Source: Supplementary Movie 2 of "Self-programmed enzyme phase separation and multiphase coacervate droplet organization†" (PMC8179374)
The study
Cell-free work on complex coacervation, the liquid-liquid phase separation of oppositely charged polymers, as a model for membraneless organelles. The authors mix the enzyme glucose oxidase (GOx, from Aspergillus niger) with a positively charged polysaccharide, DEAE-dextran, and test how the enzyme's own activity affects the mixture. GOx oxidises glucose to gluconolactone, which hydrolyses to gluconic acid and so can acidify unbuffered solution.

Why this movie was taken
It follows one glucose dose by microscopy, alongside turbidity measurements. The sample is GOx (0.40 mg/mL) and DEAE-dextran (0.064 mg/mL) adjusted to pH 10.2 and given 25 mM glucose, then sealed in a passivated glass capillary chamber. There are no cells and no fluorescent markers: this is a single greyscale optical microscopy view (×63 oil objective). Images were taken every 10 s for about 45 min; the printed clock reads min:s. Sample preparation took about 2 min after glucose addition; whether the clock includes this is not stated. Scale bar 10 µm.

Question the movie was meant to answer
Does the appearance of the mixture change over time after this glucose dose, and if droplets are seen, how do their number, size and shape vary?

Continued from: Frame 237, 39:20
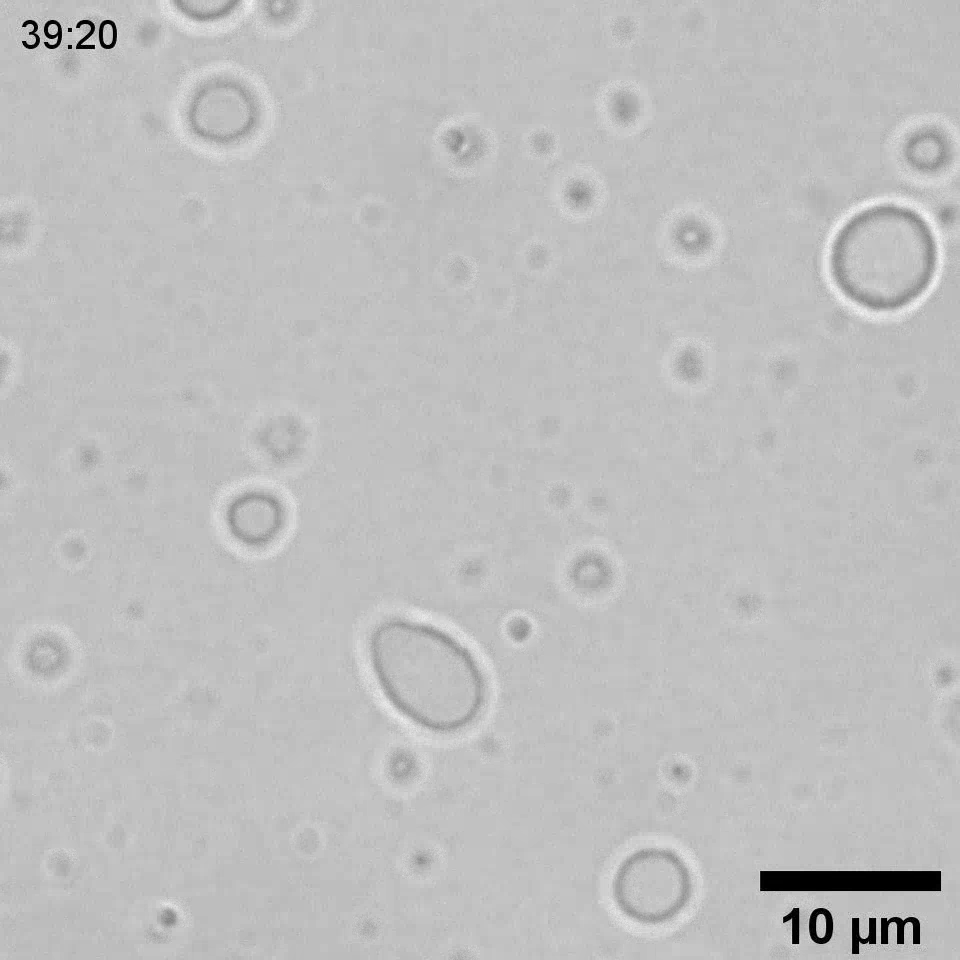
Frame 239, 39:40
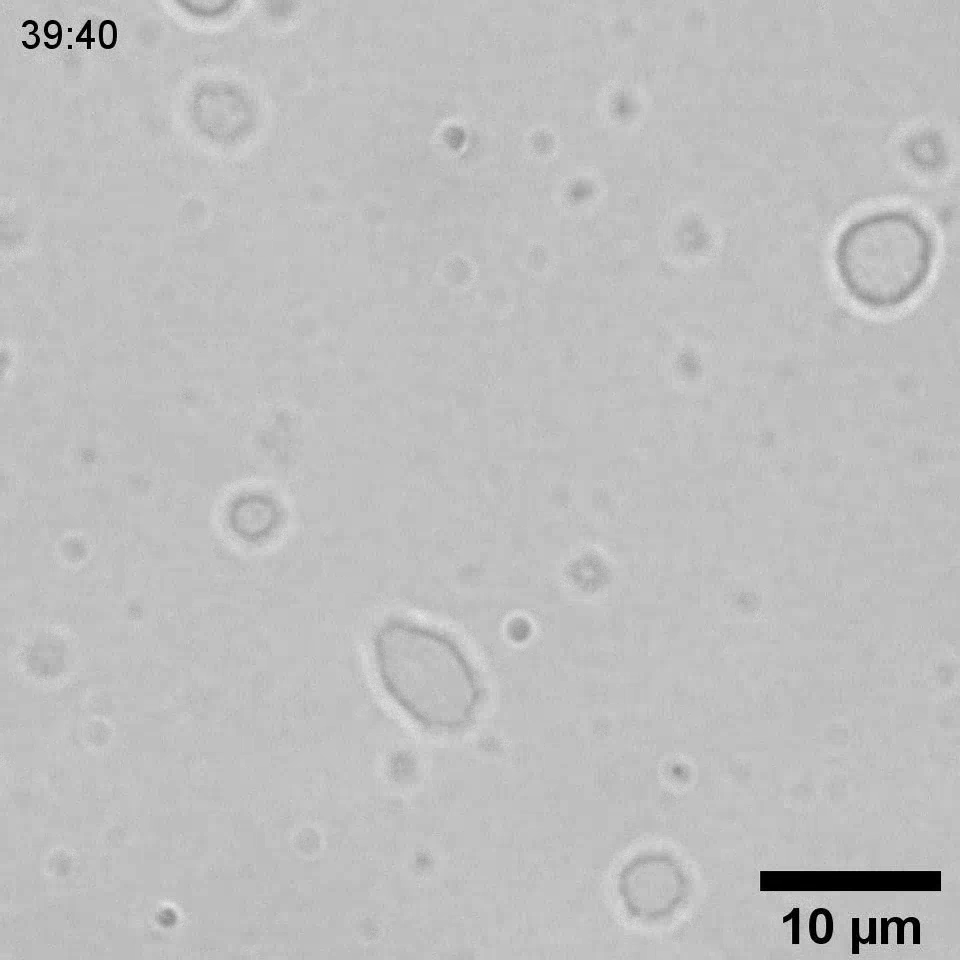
The coacervate is dissolving faster, and its surface is losing the tension that kept it round. The largest droplet shrinks from about 5.8 to 5.2 µm in 20 s, whereas its previous 0.6 µm loss took up to 100 s. That is about a quarter of its volume if it is roughly spherical. Several others narrow in place, and the upper-left droplet fades to a patchy ghost.

Shape gives new information: the largest droplet becomes lopsided, and the merged body, smooth at 39:30, is angular with an uneven rim by 39:40. As GOx/DEAE-dextran pairing fails, interfacial tension should fall towards zero, so pinning to the glass or uneven dissolution can probably deform the edge without being smoothed out. Weaker rims fit a dense phase approaching the surrounding solution in composition, although pH remains unmeasured.

The dark specks barely change, and one stands out more clearly as the droplet around it fades. This supports resistant aggregate or debris, not ordinary coacervate.

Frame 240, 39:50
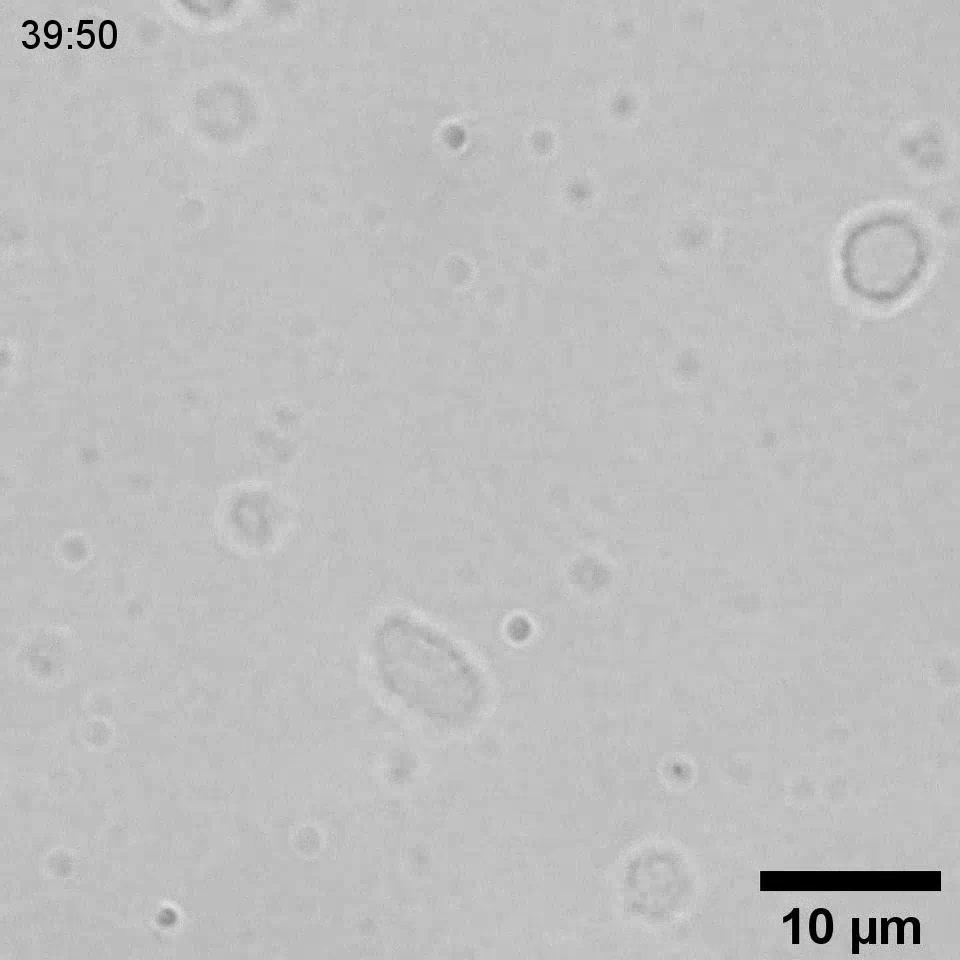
The coacervate is now dissolving still faster, and it is losing coherence from within as well as shrinking. The largest droplet narrows from about 5.2 to 4.6 µm in 10 s, roughly a third of its volume if near-spherical and twice the earlier diameter loss rate. Diffusion-limited dissolution speeds up as a droplet shrinks, but this size change explains only about 10%, so GOx/DEAE-dextran pairing is probably still weakening, perhaps as acid builds up; pH remains unmeasured.

Smaller droplets seem to follow a sequence: the rim fades, the body turns mottled, then a faint smudge remains. The lower-right droplet keeps nearly its width (about 3.6 µm) while its ring breaks into patches, and the upper-right one breaks up similarly. The merged body keeps its length but narrows, with a fainter, beaded rim. Solution probably invades a thinning, wall-pinned layer, so width alone understates the loss; internal vacuoles are possible but unresolved. The dark specks persist, again unlike ordinary coacervate.

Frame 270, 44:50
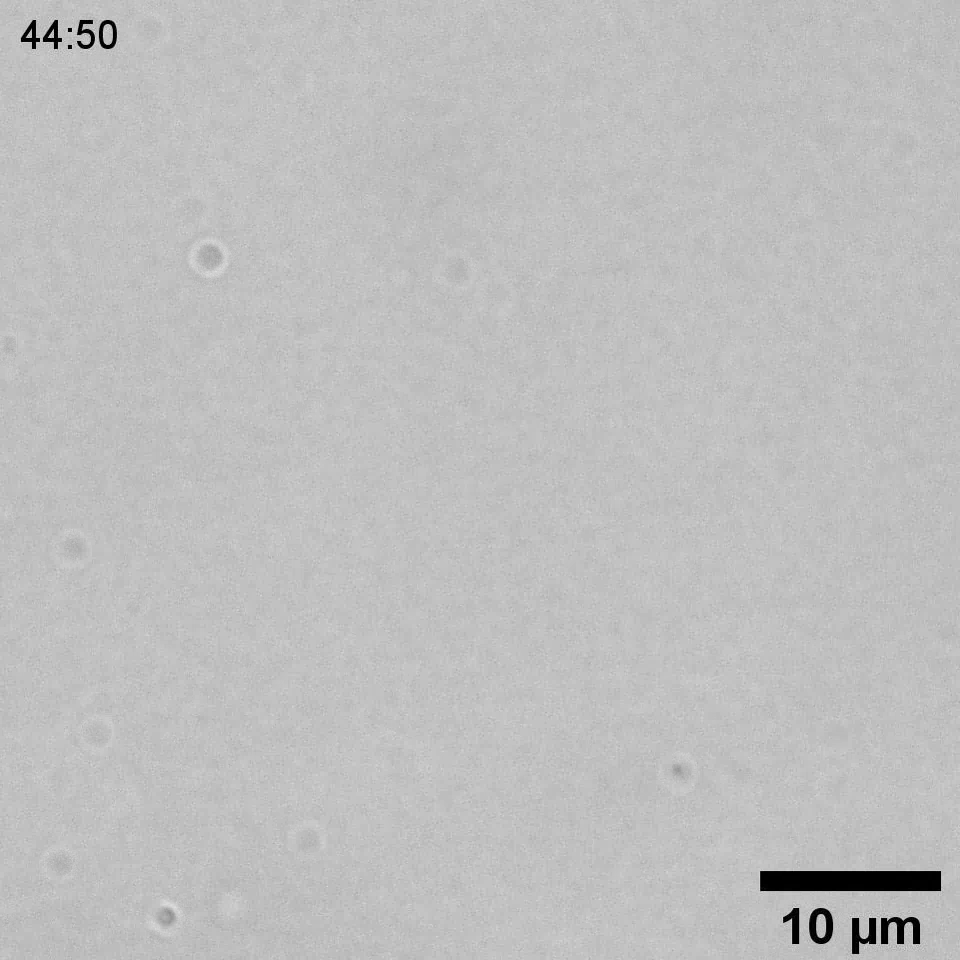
The GOx/DEAE-dextran coacervate has returned to solution. At 40:00 the largest and merged droplets are only mottled patches, the largest still about 4 µm across with no continuous rim, and by 40:10 both are gone. At its last measured rate of area loss the largest should have lasted about 36 s; it goes in 20 s or less, and it breaks up throughout rather than just shrinking at the edge. Pairing was therefore probably still weakening to the end.

No new droplets form in the following four and a half minutes. Together with the initially droplet-free solution, this fits a charge window: at high pH DEAE-dextran is too neutral to pair, while after enough acid GOx probably loses too much negative charge. Without pH readings, modest screening by accumulating gluconate cannot be excluded.

Some small bodies persist, so they are probably aggregate or debris stuck to the glass. A new one about 1 µm wide, at the upper left, arrives by 40:40 and stays, while an elongated body only passes at 41:30-41:40. Two prominent dark specks leave. One, first seen inside a shrinking droplet, outlasts all the coacervate, then at 40:40 a matching body lies a few microns away and it drifts off, so it came loose rather than dissolved. The other vanishes between 40:10 and 40:20, by loosening or dissolving.

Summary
GOx and DEAE-dextran condense when the negative enzyme meets enough protonated polymer amines. At about pH 10 the polymer is probably too neutral; acid from glucose oxidation should recharge it, then later strip GOx's own negative charge. The same logic holds elsewhere: raising pH above a polycation's pKa prevents coacervation [PMC7187140], and GOx-made acid can disassemble other coacervates [PMC6128866]. The movie fits that charge window, though pH is unmeasured.

No droplet is visible at 00:00. Out-of-focus bodies land at fixed places from about 03:10 to 03:50; refocusing by 07:20 shows that they are coacervate droplets on a chamber wall, so condensation began before 03:40. Suspended droplets then settle and stick, until arrivals nearly stop by 33:10. Enlargement comes from coalescence, clearest near 19:30 and 25:30, and from slow widening. Medium and small droplets shrink from about 33 min while the largest reaches about 6.3 µm; a clear fusion at 38:10 supports liquidity. Loss becomes general by 39:20, accelerates, and is complete by 40:10. No droplets re-form by 44:50, so one dose drives one cycle of assembly and disassembly.

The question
The movie answers clearly that the mixture changes: no visible droplets (00:00), droplet-filled (07:20 to 39:50), then almost clear (40:10 to 44:50). Faint wall-fixed bodies keep nearly the same contrast from 07:20 to 44:50, so the droplets' disappearance is not focus loss. Dose matters: the matching movie with 0.5 mM glucose keeps its droplets to 44:50.

Number and size are answered partly. Settled droplets wider than 1.5 µm rise from about six (07:20) to 25 (19:10) and roughly 40-45 (27:30 to 33:10); the largest grows from 4.6 to 6.1 µm, then 6.3 µm at 37:40. These are counts at one wall, not total droplets. Shapes stay mostly circular until the egg-shaped merger (38:10) and irregular, mottled dissolution (39:40 to 40:00). Exact onset and the pH mechanism are not resolved. In the related movie with 100 mM glucose, GOx/DEAE-dextran shells vanish between about 25 and 30 min while the ATP/polylysine cores persist, which argues against general loss of charge attraction.

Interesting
First, the largest droplets widen while smaller ones shrink (27:30 to 37:40). This may be Ostwald ripening, but droplets of similar sizes kept on 0.5 mM glucose hold or widen over the same minutes, and another fuel-driven coacervate shows no major ripening [PMC9400878]. Rising solubility as pairing weakens is therefore probably the main cause, with spreading on the glass adding to the widening. Confidence is moderate. Confocal volumes of labelled GOx with a pH dye, compared with a sample held at fixed pH, would test it.

Second, near-touching droplets stay separate for many minutes, although one pair fuses by 38:10. Pinning to the glass probably limits contact, and late mergers stay oval in the 0.5 mM movie too, but a charged surface layer could also resist fusion. Confidence is moderate. Changing the passivation, or pushing suspended droplets together with optical tweezers, would separate these.

Third, at least five faint bodies hold their places from 07:20 to 44:50. They are probably debris or adsorbed aggregate, so counts of submicron bodies overstate coacervate. I am fairly sure they are not ordinary droplets. Imaging the empty chamber first, then labelling GOx, would show whether they contain enzyme.

